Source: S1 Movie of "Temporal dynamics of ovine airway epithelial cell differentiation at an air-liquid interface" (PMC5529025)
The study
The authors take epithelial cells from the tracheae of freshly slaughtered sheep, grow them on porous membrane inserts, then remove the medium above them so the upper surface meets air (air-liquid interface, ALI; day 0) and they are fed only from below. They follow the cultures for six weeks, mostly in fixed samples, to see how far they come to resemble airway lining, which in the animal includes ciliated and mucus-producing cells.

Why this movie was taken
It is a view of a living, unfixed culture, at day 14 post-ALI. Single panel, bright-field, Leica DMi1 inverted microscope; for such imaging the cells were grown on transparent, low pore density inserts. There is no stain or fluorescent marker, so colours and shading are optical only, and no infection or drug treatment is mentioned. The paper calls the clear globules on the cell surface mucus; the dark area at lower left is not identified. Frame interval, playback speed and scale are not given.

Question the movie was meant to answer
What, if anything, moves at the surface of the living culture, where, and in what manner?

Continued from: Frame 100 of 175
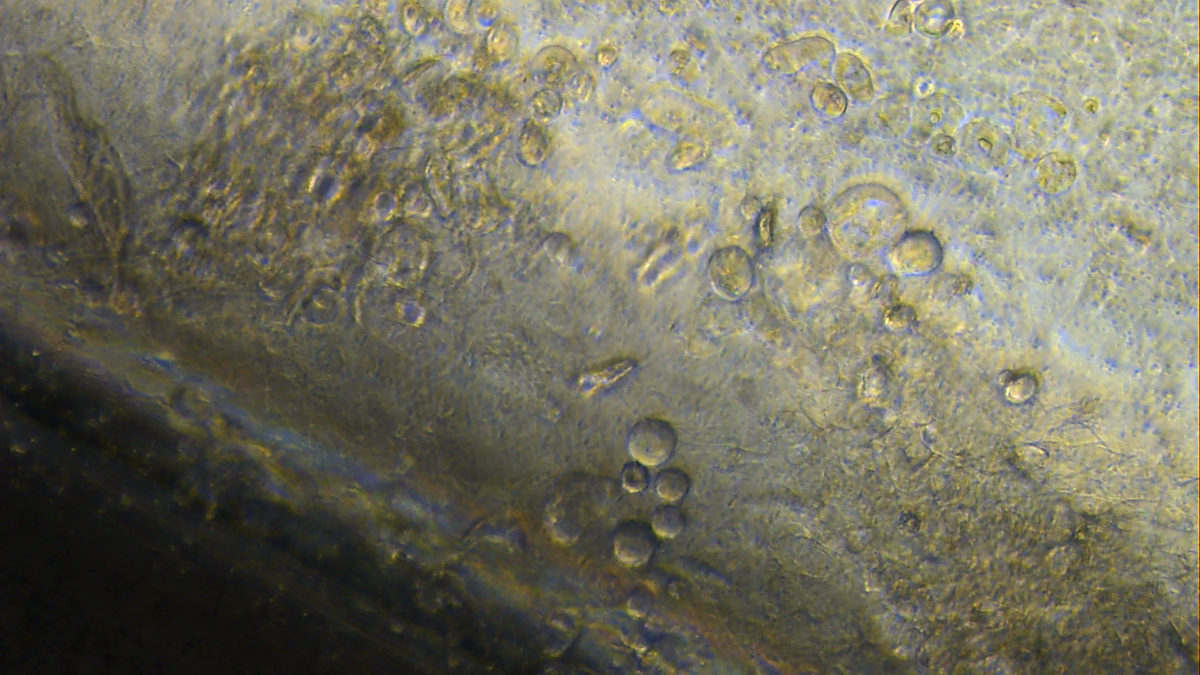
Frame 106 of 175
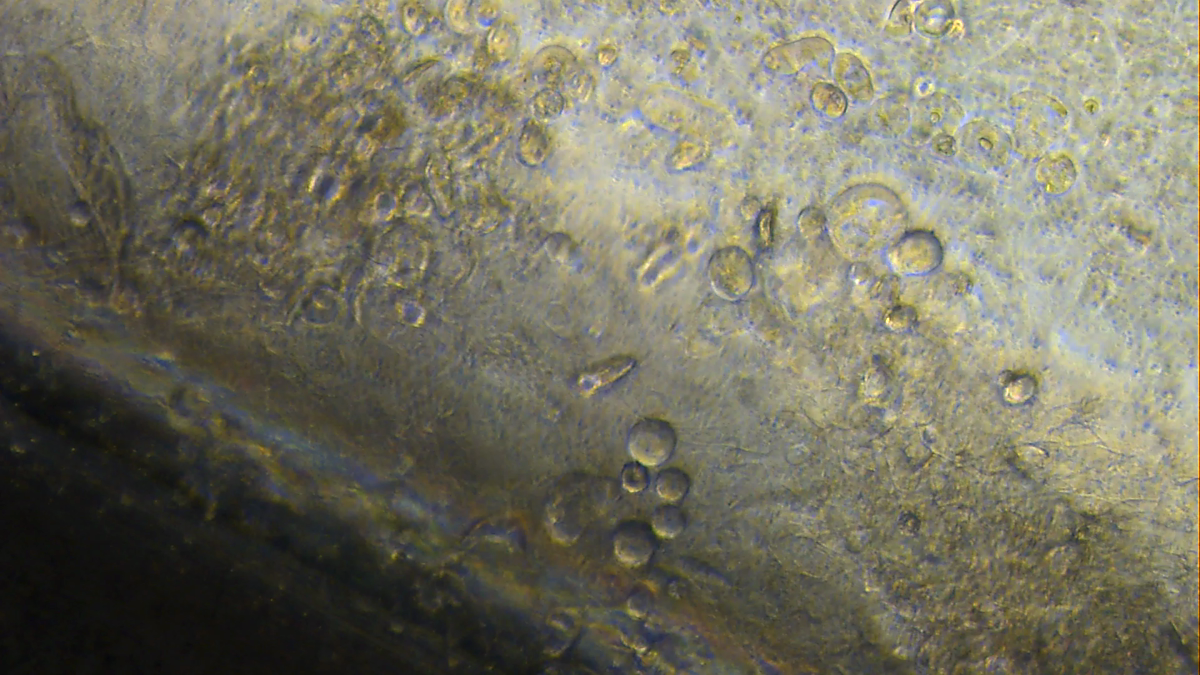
The surface carries loose material on while attached mucus stays put. The body beyond the folded strand has moved further from the dark edge over these few frames and now looks like a rounded globule coming into sharper focus. The strand and the small rounded body beside it stay put, so the field is not drifting. Flow driven by cilia could carry it, and so could passive fluid movement.

The body above the tight globule cluster keeps its place and oblique axis, and its wedge broadens slightly as a crisper lower margin comes into view. This is a small change, but it continues in the same direction as before, so the slow roll out of the edge-on pose goes on. The thread beside the cluster has turned to lie roughly across its first pose, faint but traceable.

The granular patch near the dark edge still shimmers with its local rhythm, while the folded strand beside it and the rounded cells or globules within it stay fixed. No wave can be followed across the patch. Cilia can therefore be active there without moving the attached mucus, whose globules keep their spacing.

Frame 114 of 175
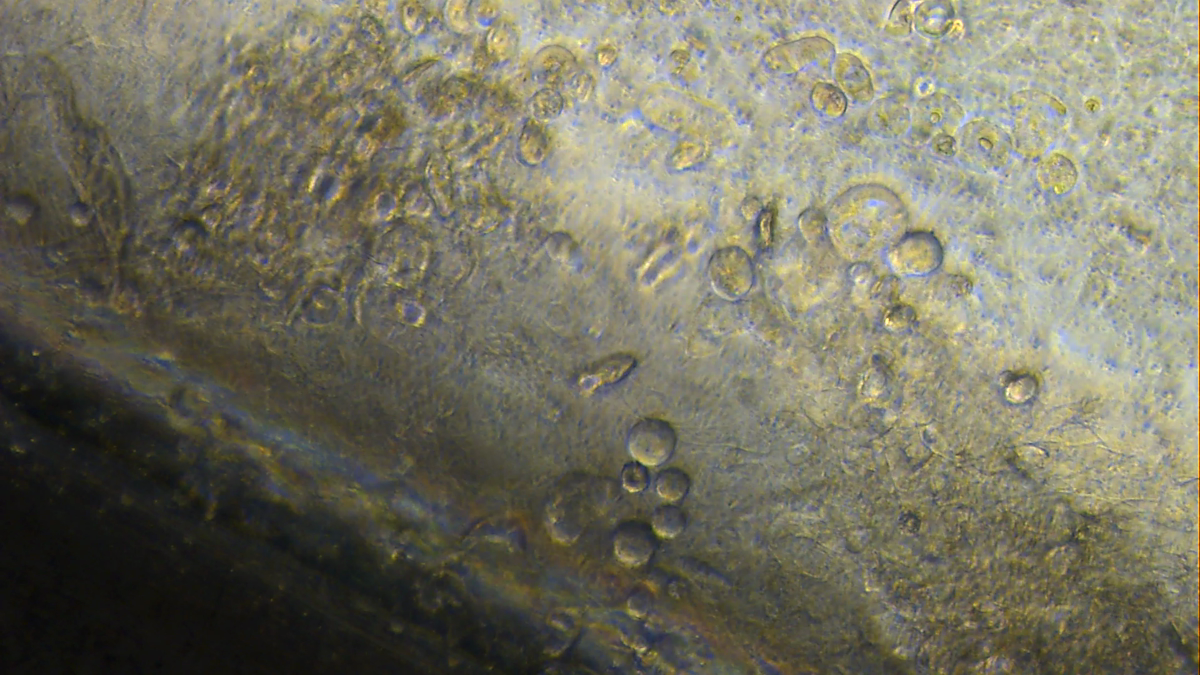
The loosely held body above the tight globule cluster keeps rolling slowly. It keeps its place and oblique axis, but its upper face widens and more internal texture shows, as another face turns into view. This argues against a tether having stopped it for good.

Beyond the folded strand, the travelling globule is now sharp and well inside the view. Since it entered it has moved away from the dark edge by about its own width or more, first inward and now curving back toward the limit of view. The curved path, past a strand and a small rounded body that hold still, suggests a local eddy. In human airway cultures, cilia beating in circular patterns drive such swirls on many scales (PMC5799192), but this movie does not show what drives this one.

Beside the granular patch, a grainy body next to a dark-capped one has changed shape and settled closer to it, while the dark cap keeps its place. It has probably rolled or slid locally. The main globule groups keep their spacing, so organised transport of attached mucus remains unseen.

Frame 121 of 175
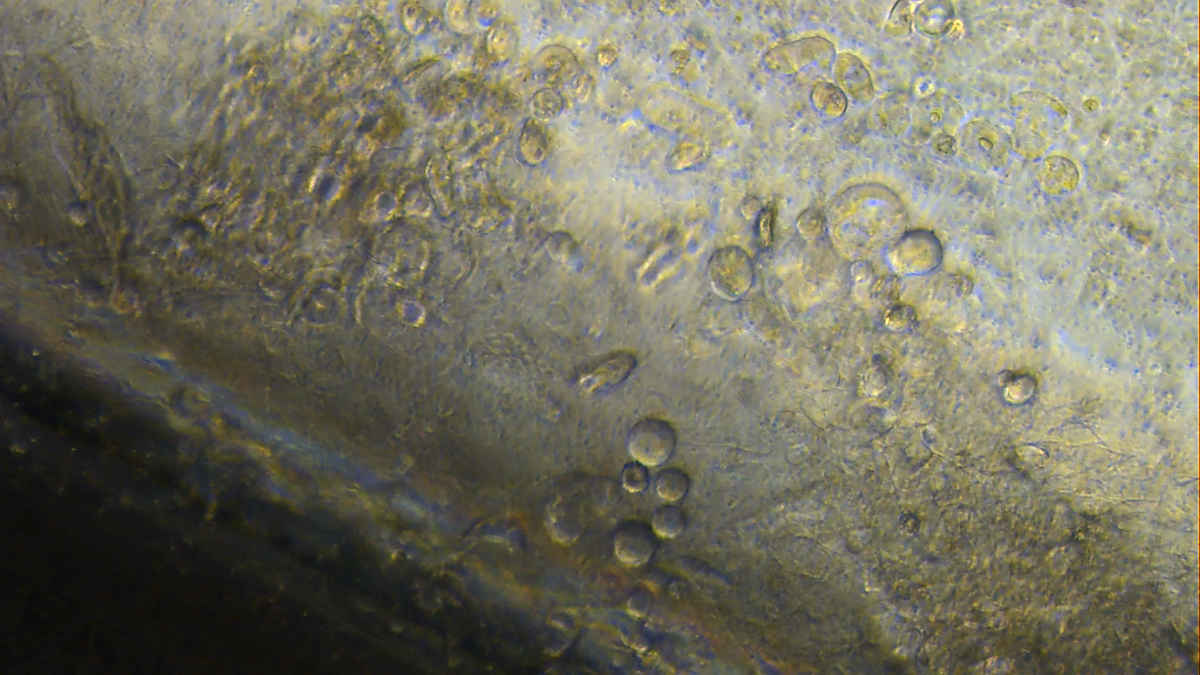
The culture keeps carrying a loose globule along a curved path. The globule beyond the folded strand shifts by roughly half its own width, away from the dark edge and out toward the limit of view, where it is now partly cut off. The smaller rounded body beside the strand stays put, so this is local movement and not field drift, and a change of focus alone would not displace it sideways. It came in, ran beside the strand and is curving out again, which suggests flow around a local centre beyond the view. Cilia could drive that flow, but passive fluid movement could too.

The body above the tight globule cluster broadens steadily, and a pale streak begins to show within it, so its slow roll is gathering pace. The thread has turned through about 130° and now leans away from the cluster.

The lone grainy globule far from the dark edge is well into its second turn. The main globule groups remain in place, so transport here is patchy, probably limited to unattached material.

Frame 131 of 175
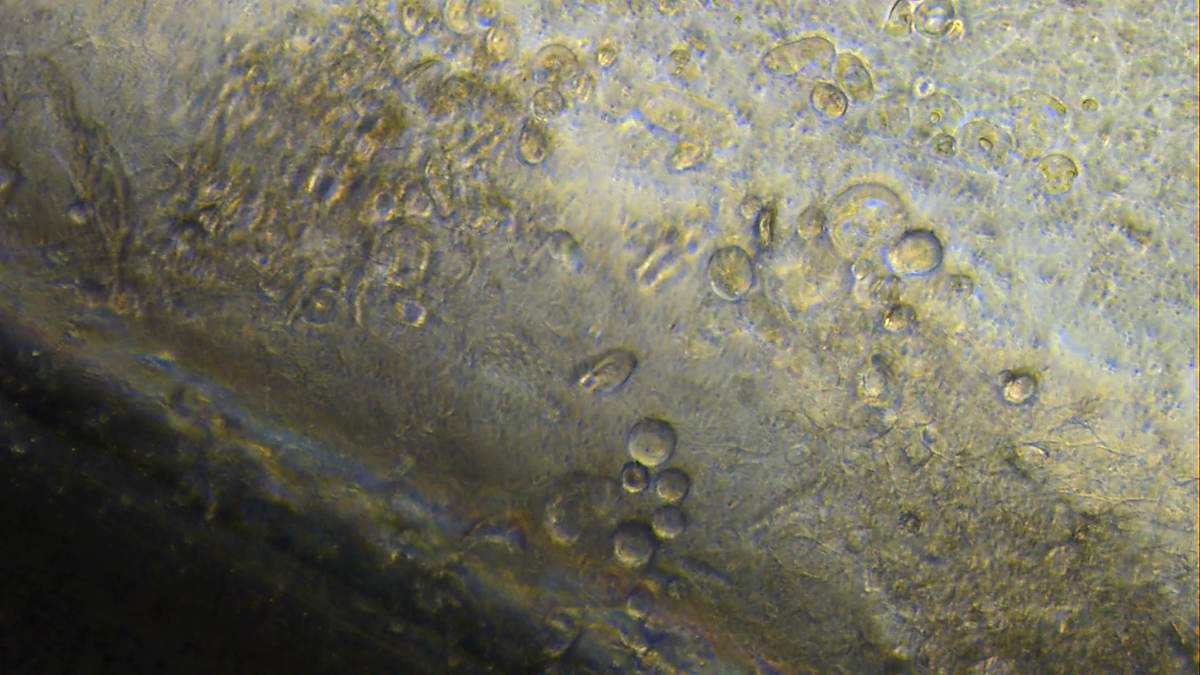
The loosely held body above the tight globule cluster is rolling faster. It keeps its place and oblique axis, but its wedge fills out into a broader, rounded capsule, and a pale streak and more internal texture come into view. Slow turning near edge-on followed by faster broadening fits a flattened body under continuing shear, though it has still not completed a repeating cycle.

The globule beyond the folded strand continues outward past the limit of view and also shifts further from the dark edge, while the strand and the small rounded body beside it stay put. This continues its earlier curved route and strengthens the case for a lasting local flow. Cilia could drive it, but so could passive flow.

The thread beside the cluster sharpens as it turns on, still in the same sense. The surface around the larger globules and the isolated globule beyond them keep a rhythmic flicker, which fits beating cilia, whereas the tight cluster shows none. The main mucus globules stay in place, so organised transport of attached mucus remains unproven.

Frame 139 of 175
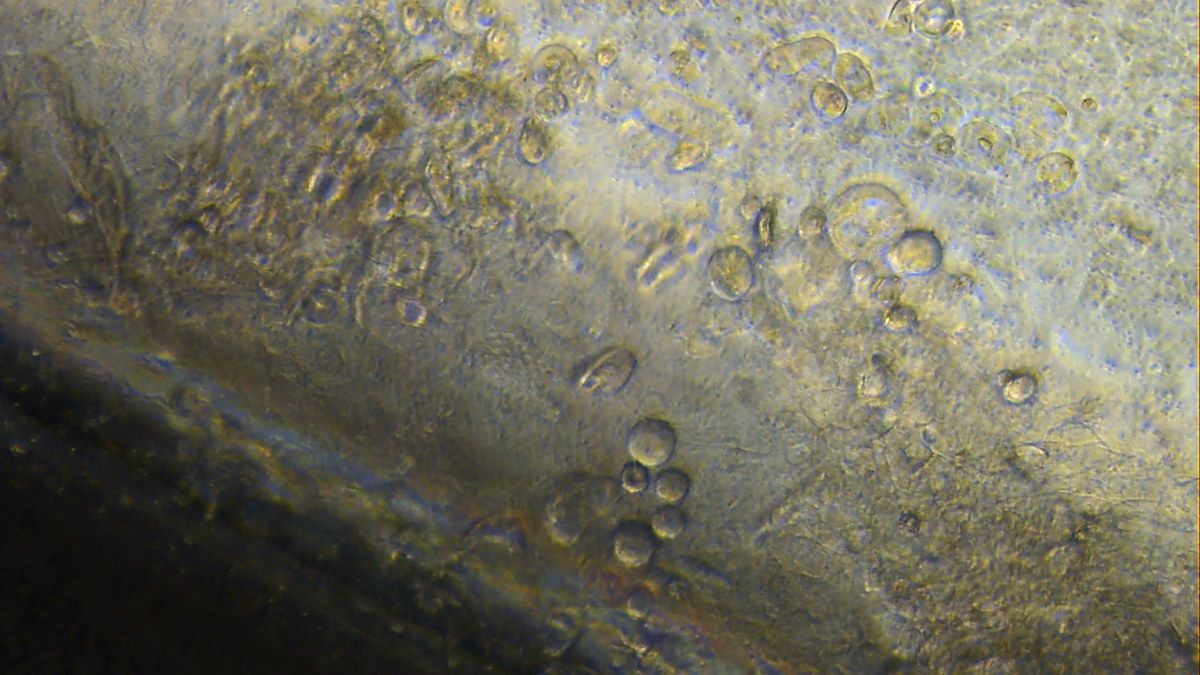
The loosely held body above the tight globule cluster keeps rolling in place. Its notched capsule outline fills out into a smoother, broader oval, and the pale streak inside becomes a longer groove bordered by a rim, while its position and oblique axis hardly change. A folded or dished face turning into view would do this, which fits a shed cell or flake better than a uniform mucus droplet. Slow swelling could also broaden it, but the earlier narrowing favours rolling. It is approaching a second broad phase, though at a different tilt from the first, so a full cycle is still not shown for this body.

The globule beyond the folded strand has moved further the same way and is now almost out of view, while the strand stays put. Behind it, a second blurred body has begun to enter where the first one did. Two bodies arriving one after the other at the same place make a sustained local flow more likely than a chance nudge, whether cilia or passive flow drives it.

The attached mucus globules keep their spacing, and individual cilia remain unresolved.

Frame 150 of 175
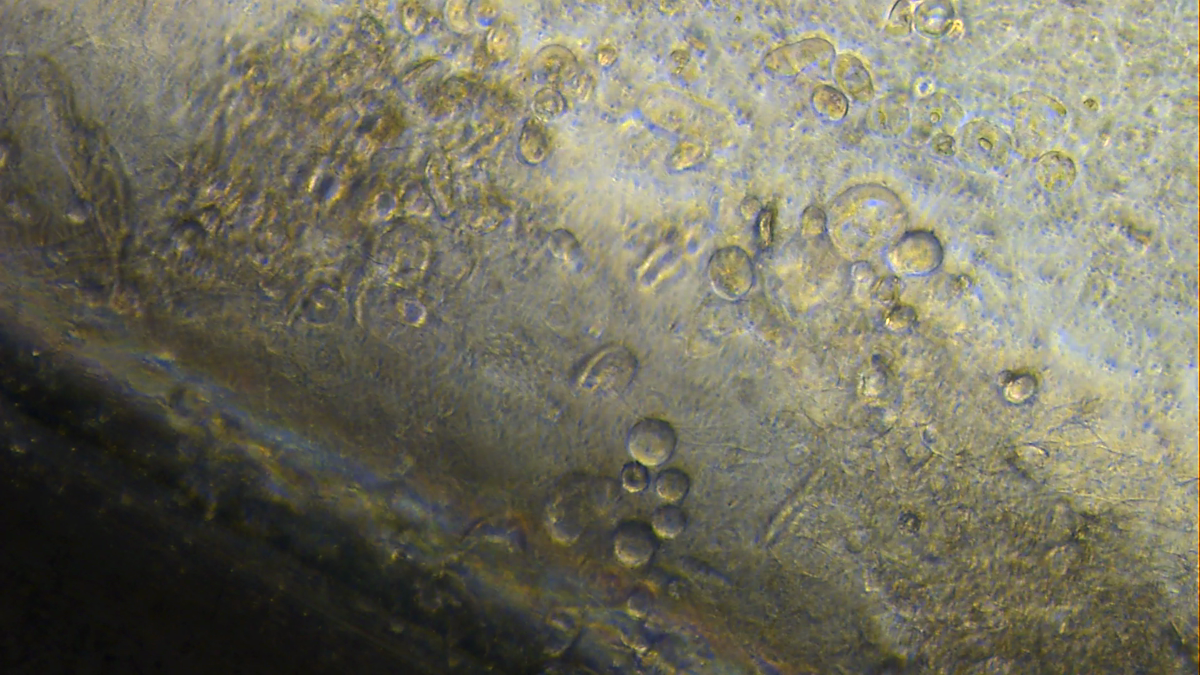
A lasting local flow now carries a second body along the route of the first. Beyond the folded strand, the new body has moved in, away from the dark edge and then back toward the limit of view, while the earlier globule, partly cut off, moves ahead of it in the same direction. The strand and the small rounded body beside it keep their places. Repeated travel along one curved route points to a steady eddy or stream; cilia beneath it could drive that, though passive flow is not excluded.

The thread beside the tight globule cluster has turned through about 155° since the start, always in the same sense and with no break in its motion. It is now a sharp, straight, oblique strand leaning away from the cluster. Continued one-way turning rules out simple rocking about an attachment.

The body above the cluster keeps rolling in place: its rim shifts toward the side facing away from the cluster, its outline broadens and its near end becomes less sharply bounded. Three moving objects among fixed globules fit persistent, local shear.

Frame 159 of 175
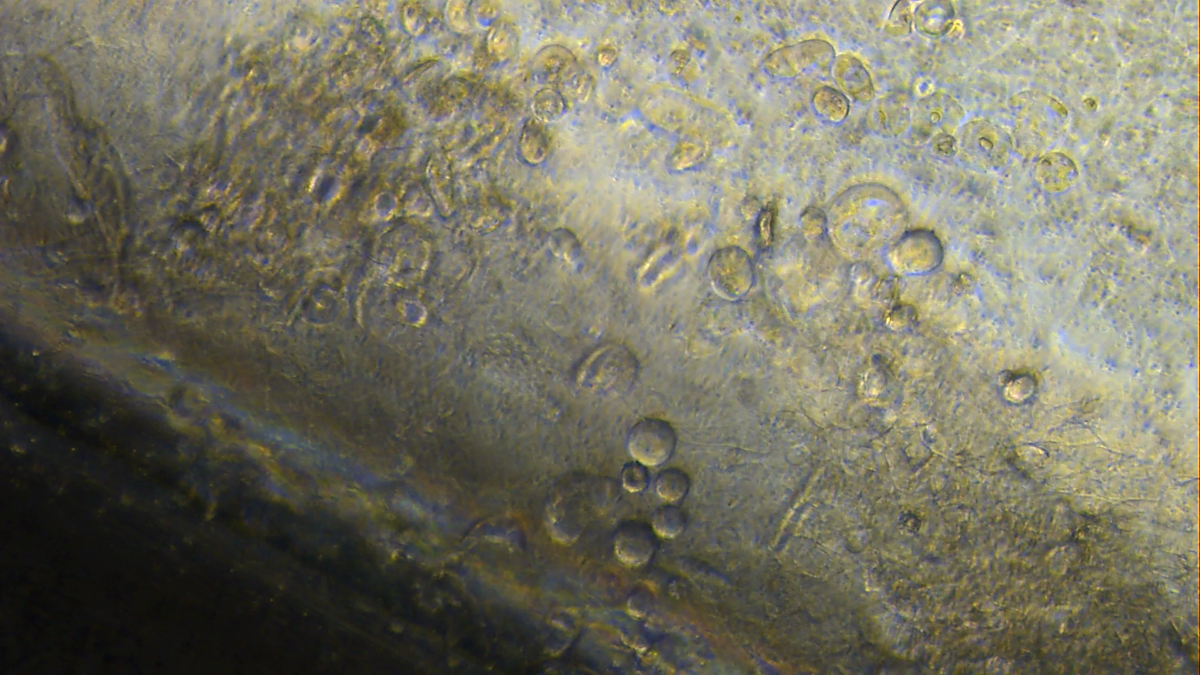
The loosely held body above the tight globule cluster is still rolling in place. Its pale rim and groove shift toward the flank facing away from the cluster while a smooth, domed face widens beside them, so the oval becomes broader and rounder. An internal feature crossing the body in one direction is better evidence for rotation than a changing outline alone, and makes simple swelling less likely. It is now in a second broad phase, but this face does not clearly match the first, so a full cycle remains unproven for this body.

The lone grainy globule far from the dark edge has now turned full circle a second time, showing its starting face again. Its rotation is therefore steady and truly repeating, at roughly 75 to 80 frames a turn.

The thread beside the cluster becomes sharper and more upright, its lower end shifting away from the globules. Beyond the folded strand, the two travelling bodies move on one behind the other along the limit of view. Sustained shear, probably from cilia, could drive all of these, while the attached mucus keeps its spacing.

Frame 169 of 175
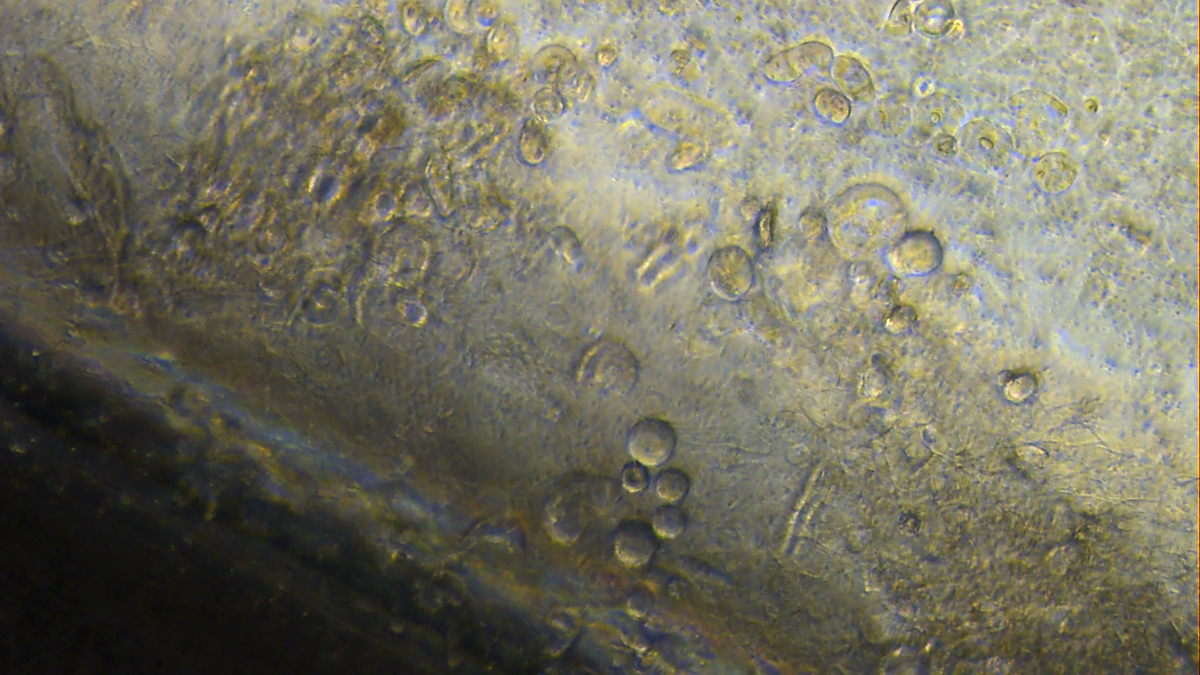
The thread beside the tight globule cluster has almost completed a half-turn, about 170° since the start. Its lower end shifts away from the globules while its upper end barely moves, so it stands more upright, close to its first line but with its ends exchanged. It could be followed throughout, turning counterclockwise without reversing, so it is rotating, not rocking. It also broadens from a single line into a narrow band with two edges, so it is probably a ribbon or flattened strand rolling as it turns; sharper focus could contribute.

The body above the cluster keeps rolling in place: its rim moves toward one flank and its domed face occupies more of a nearly round outline.

At the limit of view beside the coarse patch beyond the thread, another rounded, refractile mass pushes in over fixed texture. In the three-globule group further into the sheet, one end of the long pair begins to swing slightly. Persistent local flow therefore still turns and carries loose material without clearing attached mucus. Cilia remain the likely driver, though none is resolved individually.

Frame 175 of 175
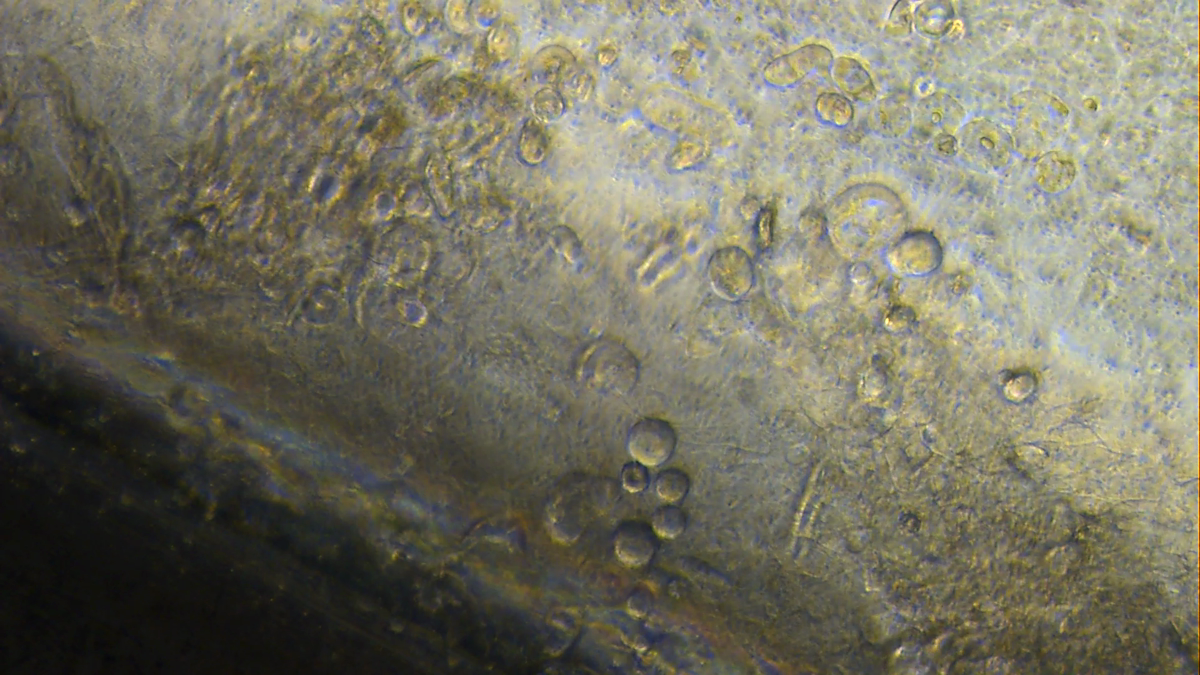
The surface ends the movie as it has behaved throughout: local forces turn or carry loose material while most mucus stays attached. The thread beside the tight globule cluster swings a little further upright and keeps two edges, which supports a flattened ribbon. The body above the cluster changes only slightly.

Within the three-globule group further into the sheet, the free end of the long pair swings toward the grainy globule beside it, and that globule shifts and its internal texture rearranges. This group had been almost still, so something has begun to push it. The mass beside the coarse patch beyond the thread advances further into view, and the second travelling body beyond the folded strand moves on along the margin.

Overall, one globule completed two turns in place, the thread made about half a turn, and loose bodies travelled at two margins of the view. Rhythmic, patch-specific flicker in the granular patch and around the larger globules fits beating cilia, which are the most likely driver, although passive flow is not excluded. No single cilium and no organised transport of attached mucus was resolved.

